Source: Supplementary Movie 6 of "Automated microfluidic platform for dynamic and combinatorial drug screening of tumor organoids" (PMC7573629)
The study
The authors build an automated microfluidic device with 200 small wells for 3D culture in gel, feed it through programmed fluid channels, and use it to culture and drug-test organoids derived from patients' pancreatic tumours.

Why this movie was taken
It is part of the basic description of culture on the device, before any drug testing. Cells come from the pancreatic ductal adenocarcinoma of one patient (patient 1). Cultures were dissociated, mixed into about 70% Matrigel and 30% growth medium, and pipetted into the wells; medium is exchanged automatically. The view is a single panel of phase contrast (grey, no fluorescent marker, 10x objective), showing one round well; the bright curved edge is the chamber wall. The gel has depth, so some objects are out of focus. The printed clock runs from 0 to 274 h over 138 frames, about 2 h per frame. The length of the white scale bar is not stated for the movie (100 µm in the paper's related figure).

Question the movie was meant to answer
What do patient-derived tumour cells do over days in the device, in number, size, shape and arrangement?

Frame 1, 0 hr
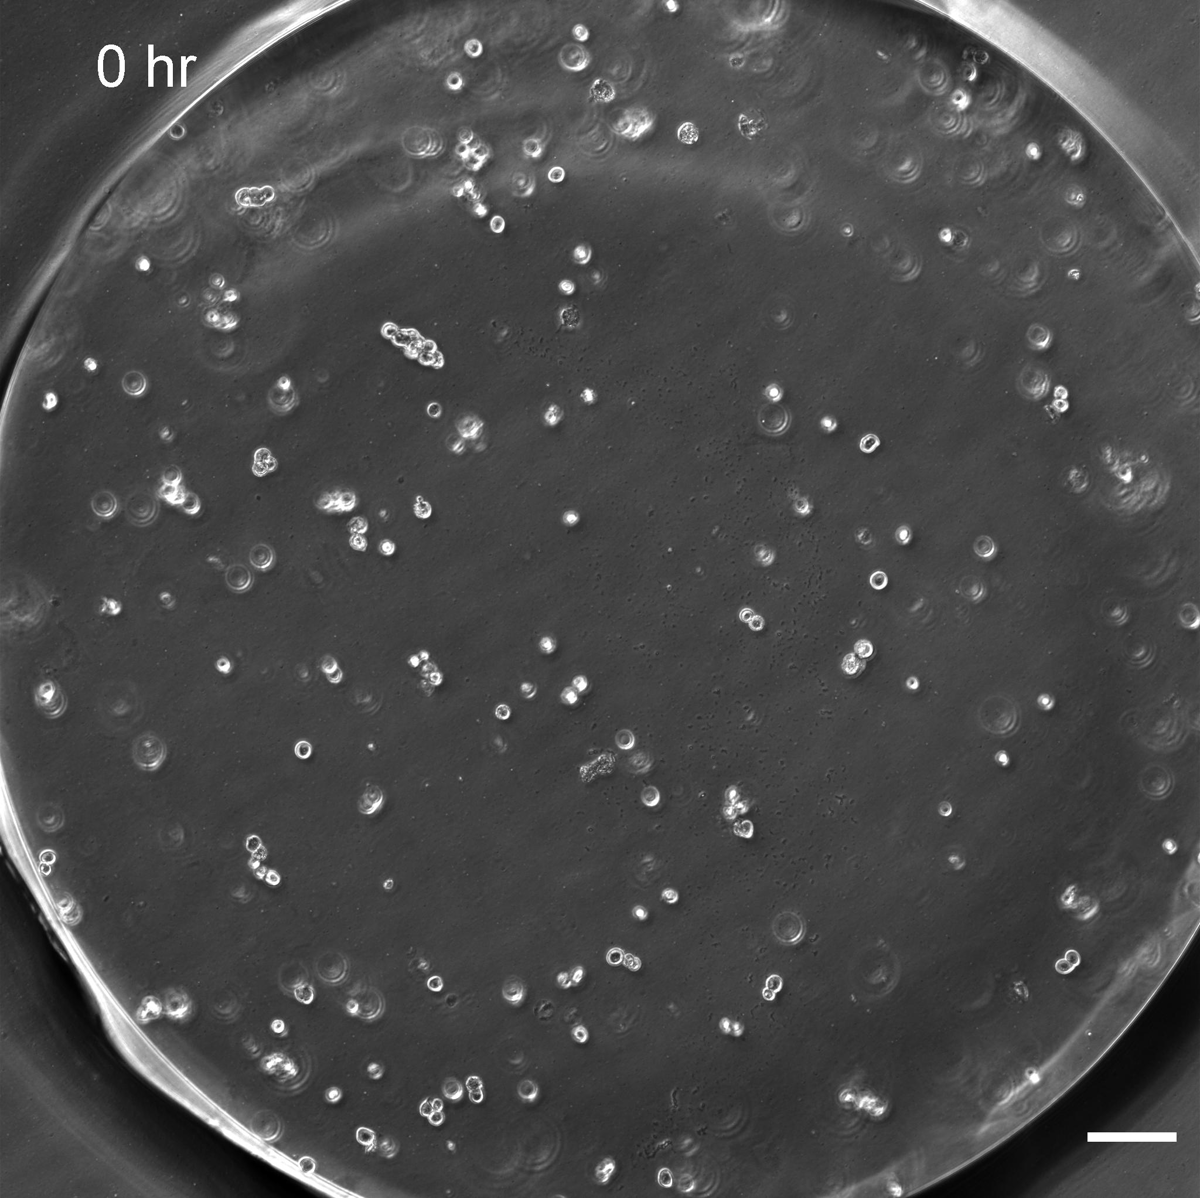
These are tumour epithelial cells from one patient's pancreatic ductal adenocarcinoma, just broken apart and suspended in Matrigel, a soft gel rich in laminin and collagen IV that stands in for basement membrane. In other epithelial cultures, integrins binding such a matrix keep detached cells alive, while cadherin junctions hold daughter cells and neighbours together. Ductal cells can then polarise and pump fluid into a lumen, making a hollow cyst, or they can stay solid or invade. The movie asks which of these the patient's cells do over about 11 days, and whether their structures arise by division, by cells moving together, or by fusion.

At the start the cells are dispersed and unorganised. Most are single and rounded, with no visible protrusions, as expected when dissociation has stripped their contacts and they have not yet gripped the gel. Doublets and small clumps lie among them, including an elongated cluster of roughly eight or more cells whose separate outlines still show; these are probably fragments that dissociation left intact, so not every later organoid need be clonal. A few dark, granular bodies are probably dying cells or debris. No clear lumen is visible. Cells sit at many depths, so the blurred, ringed ones are out of focus and cannot be judged for viability.

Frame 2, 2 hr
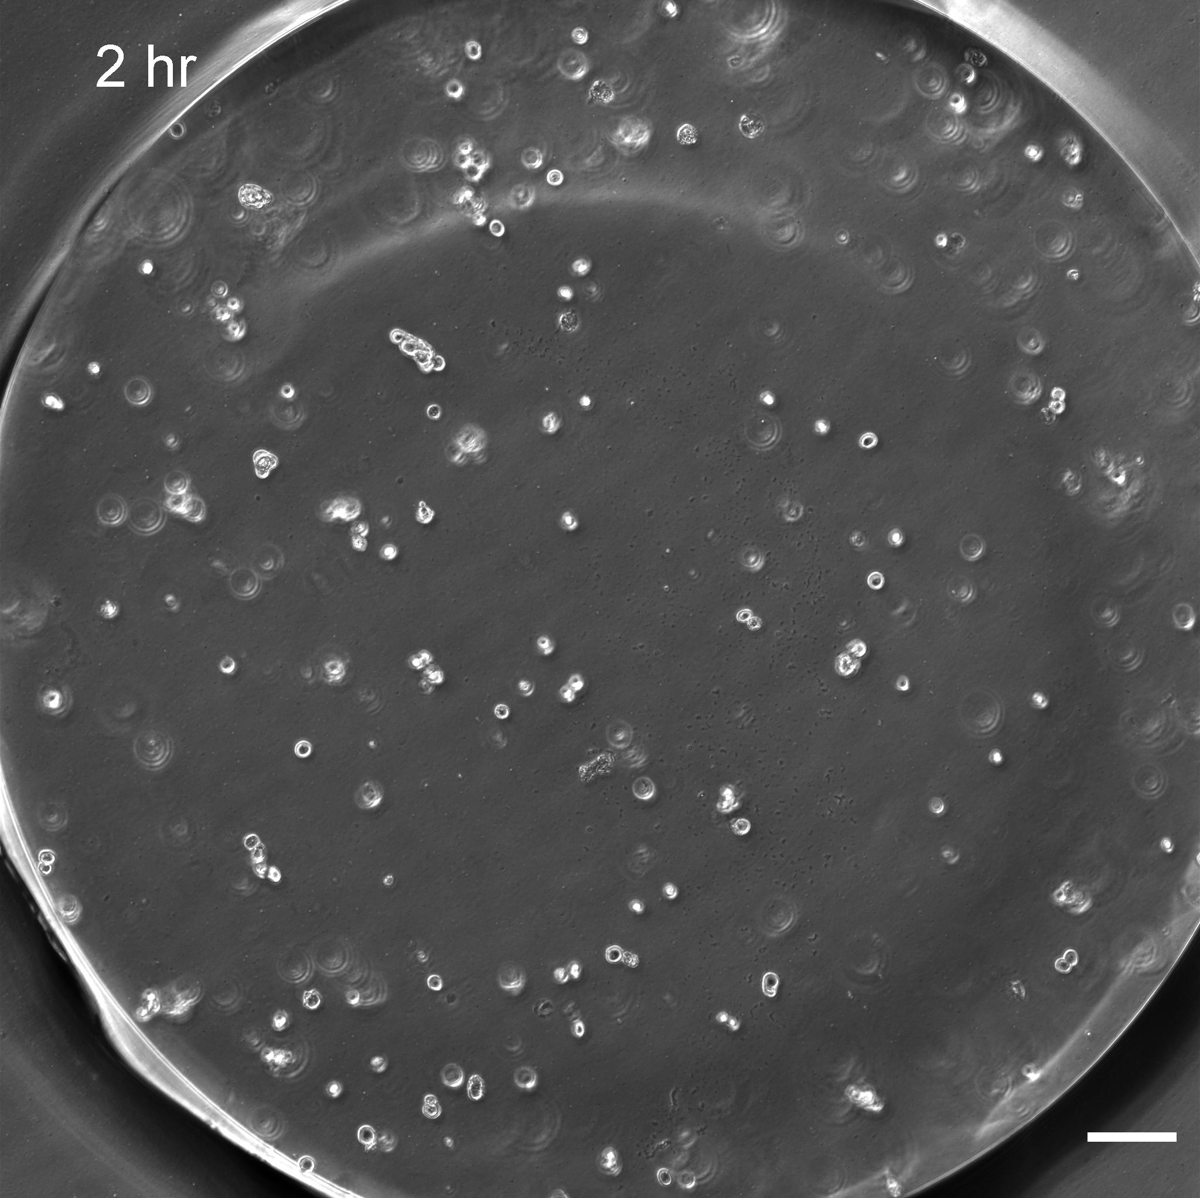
The cells already in contact are starting to compact, the first step from loose clump to cohesive epithelial structure. The three- to four-cell chain near the upper left wall has drawn into a short oval. The small trefoil clump below it has lost some of the notches between its cells, and several doublets near the lower wall now share a smoother outline. The large elongated cluster has tightened only slightly. Two hours is too short for growth to explain this. More likely, cadherin contacts are re-forming and spreading while cortical actomyosin pulls the cells together, although a clump turning in the gel could also look shorter.

Isolated cells stay round, without visible protrusions, and I see no clear division. Neighbouring cells shift slightly inward together from several sides of the well, which suggests the gel is settling or contracting and carrying them, rather than cells crawling toward each other. So compaction is so far local, among cells that started together.

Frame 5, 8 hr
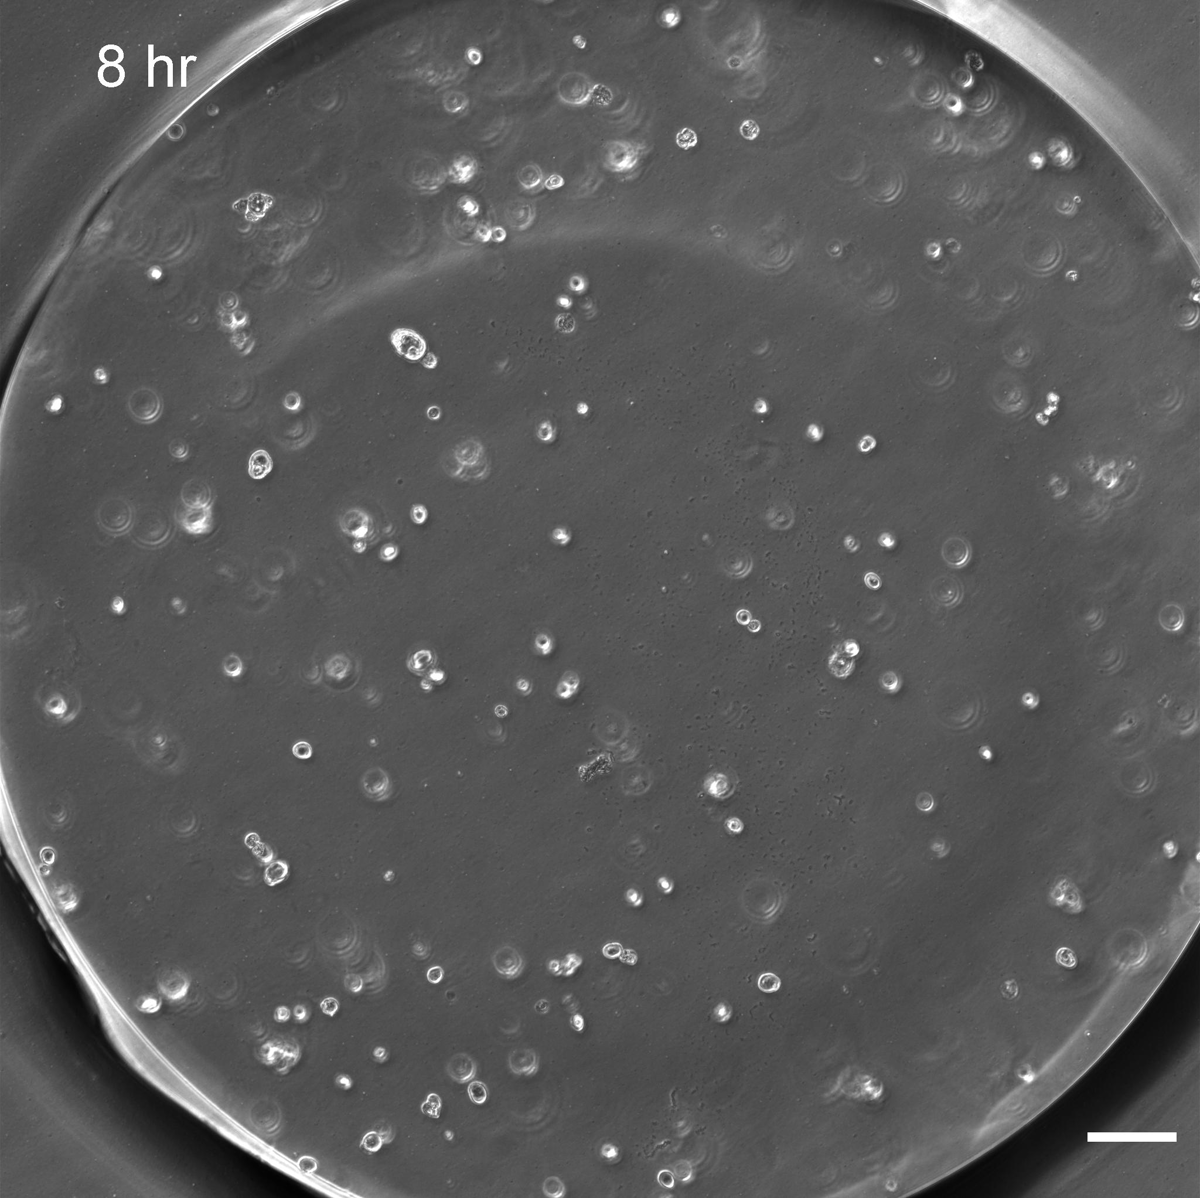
Compaction now takes over many of the clumps, as cells that began in contact merge into units with one shared outline. The large elongated cluster shortens and fattens by 4 h, loses most of the notches between its cells by 6 h, and is a smooth ovoid by 8 h, with one small cell still hanging off its end. The trefoil has become an oval, and the doublet near the lower right wall now shares a single contour. Spreading cadherin contacts and tension in the outer actomyosin cortex would probably do this, rounding tissue like a liquid drop. Growth need not contribute, and the pale rim with a darker centre is not yet evidence of a lumen, since phase contrast haloes smooth edges.

Cohesion varies: a central pair stays two distinct spheres, while the oval near the upper left wall has become lobed again, so its early compaction was not stable. Isolated cells remain round, and the shared inward drift continues, still favouring gel movement over migration.

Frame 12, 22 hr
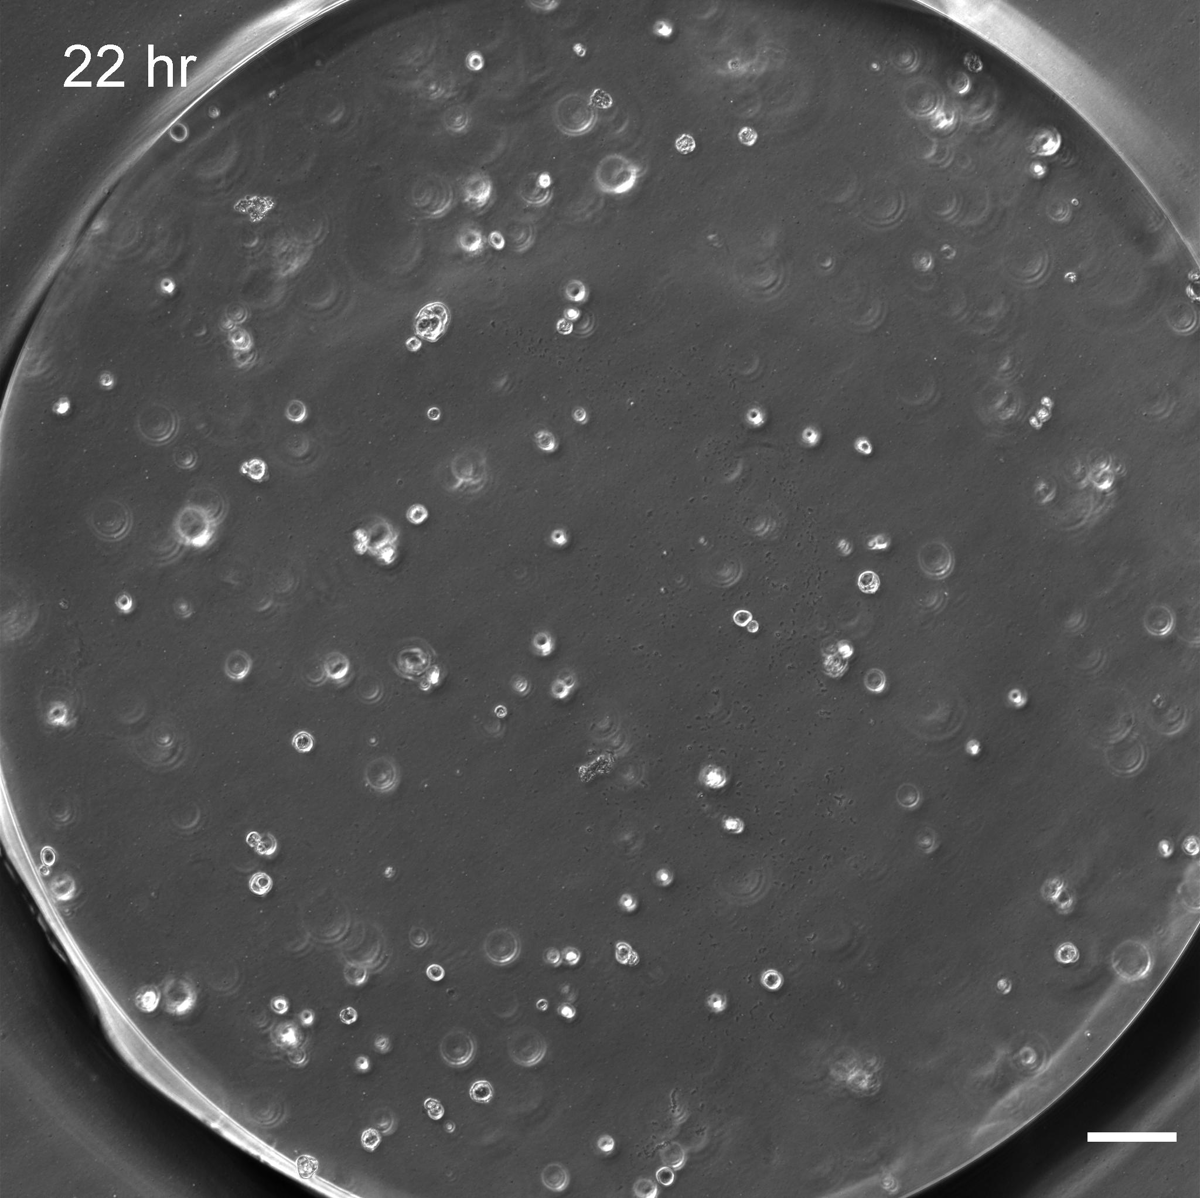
The larger cell groups are now moving as well as rounding up. The big compacted cluster becomes nearly spherical by 12 h, then by 22 h has travelled roughly its own width, against the local gel drift, while an isolated cell below it barely moves. Its attached small cell shifts steadily around its edge. This suggests that the group is rolling or rotating, probably by integrin traction on laminin with cells coupled through cadherins, as known in other epithelial spheroids, though the small cell could be crawling instead. So gel movement no longer explains all displacement.

Contacts are also being remade. To the lower left of that cluster, a larger unit and its small neighbours gather into one lobed group, a possible early step in coalescence. The chain near the lower left wall instead separates into a doublet and a sphere by 16 h.

Not every clump recovers from dissociation. The oval near the upper left wall, lobed at 8 h, becomes an irregular, granular body by 12 h and then stops changing, so it is probably dying. The former trefoil also loses its smooth outline and turns granular.

Most isolated cells remain single. A few look bigger or doubled, but I cannot confirm division or a lumen.

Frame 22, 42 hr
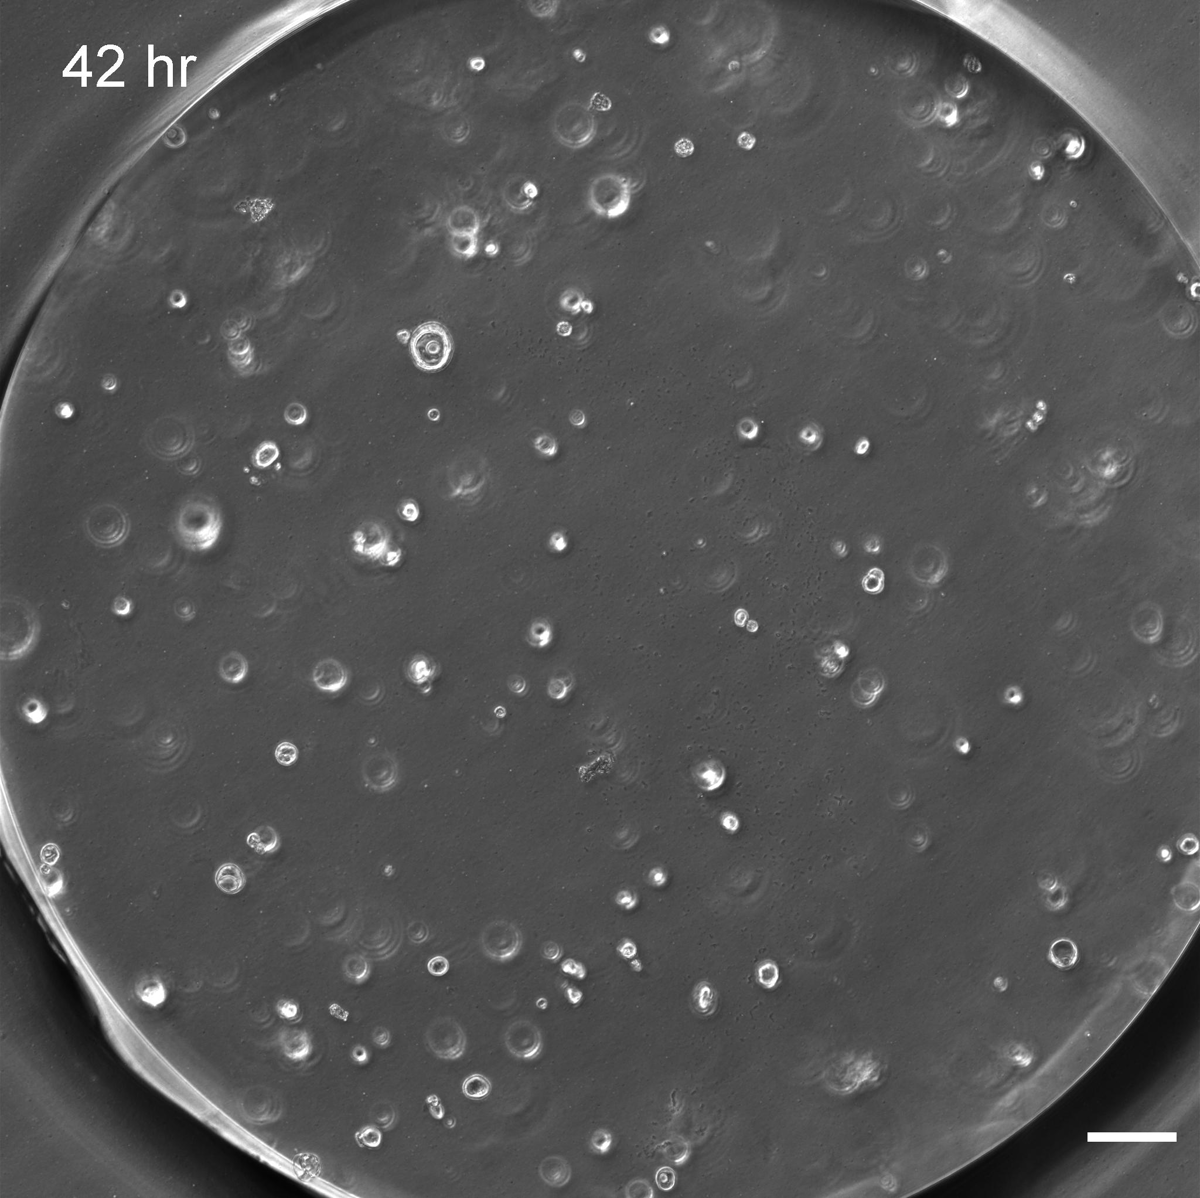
The tumour cells now appear to be growing and organising internally, while nearby units meet and sometimes part. The large travelling cluster has resolved into a sphere with a distinct inner contour, the first good candidate for a lumen. Polarised secretion into a shared apical space could produce this, but phase contrast at one depth cannot prove a cavity.

Near the lower left wall, two separate units touch at about 26 h and look like one compact body by 32 h. They may be coalescing, but both are out of focus, so one sliding over the other at a different depth would look the same. Contact does not guarantee fusion: the sphere released earlier from the nearby chain enlarges, meets its former doublet at 30 to 32 h and moves off again by 42 h. Its visible internal boundaries suggest that division contributes to its growth. Another rounded unit lengthens, then shows internal partitions by 42 h, consistent with division though no mitosis is resolved.

Not all survive: one round cell near the lower left wall collapses into a small granular remnant between 32 and 36 h, probably dying. Many isolated cells change little, so growth is uneven.

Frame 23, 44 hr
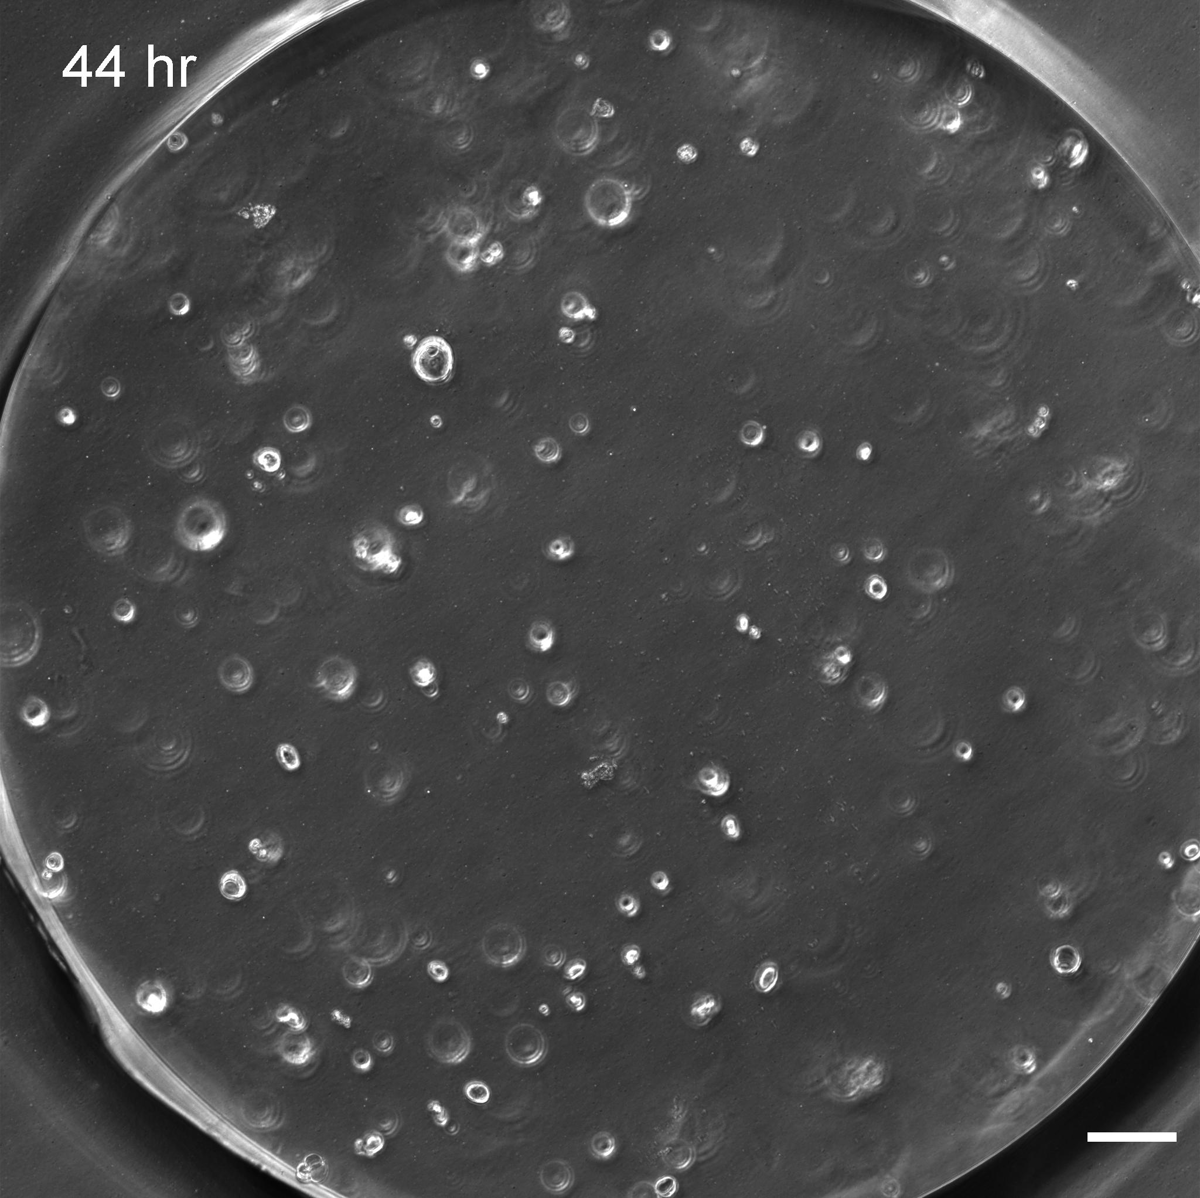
The tumour units keep their overall arrangement over these two hours, with no new merger or clear death. Most neighbours shift together by a small amount, and many change sharpness, so a slight change in focal plane probably accounts for much of the altered texture.

This tempers the last note: the large travelling sphere now has a strong rim but a much less distinct inner contour, and internal boundaries in the sphere released from the chain are also harder to read. The lumen and the cell partitions therefore remain unproven.

Some outline changes may still be real. A partitioned unit in the lower left becomes oval, and a compact rounded cell right of centre in the lower half becomes two-lobed. Cytokinesis could produce the second shape, but so could a doublet turning in the gel. The large sphere moves further than its neighbours, consistent with continued active motility, while the released sphere stays separate from its former doublet.

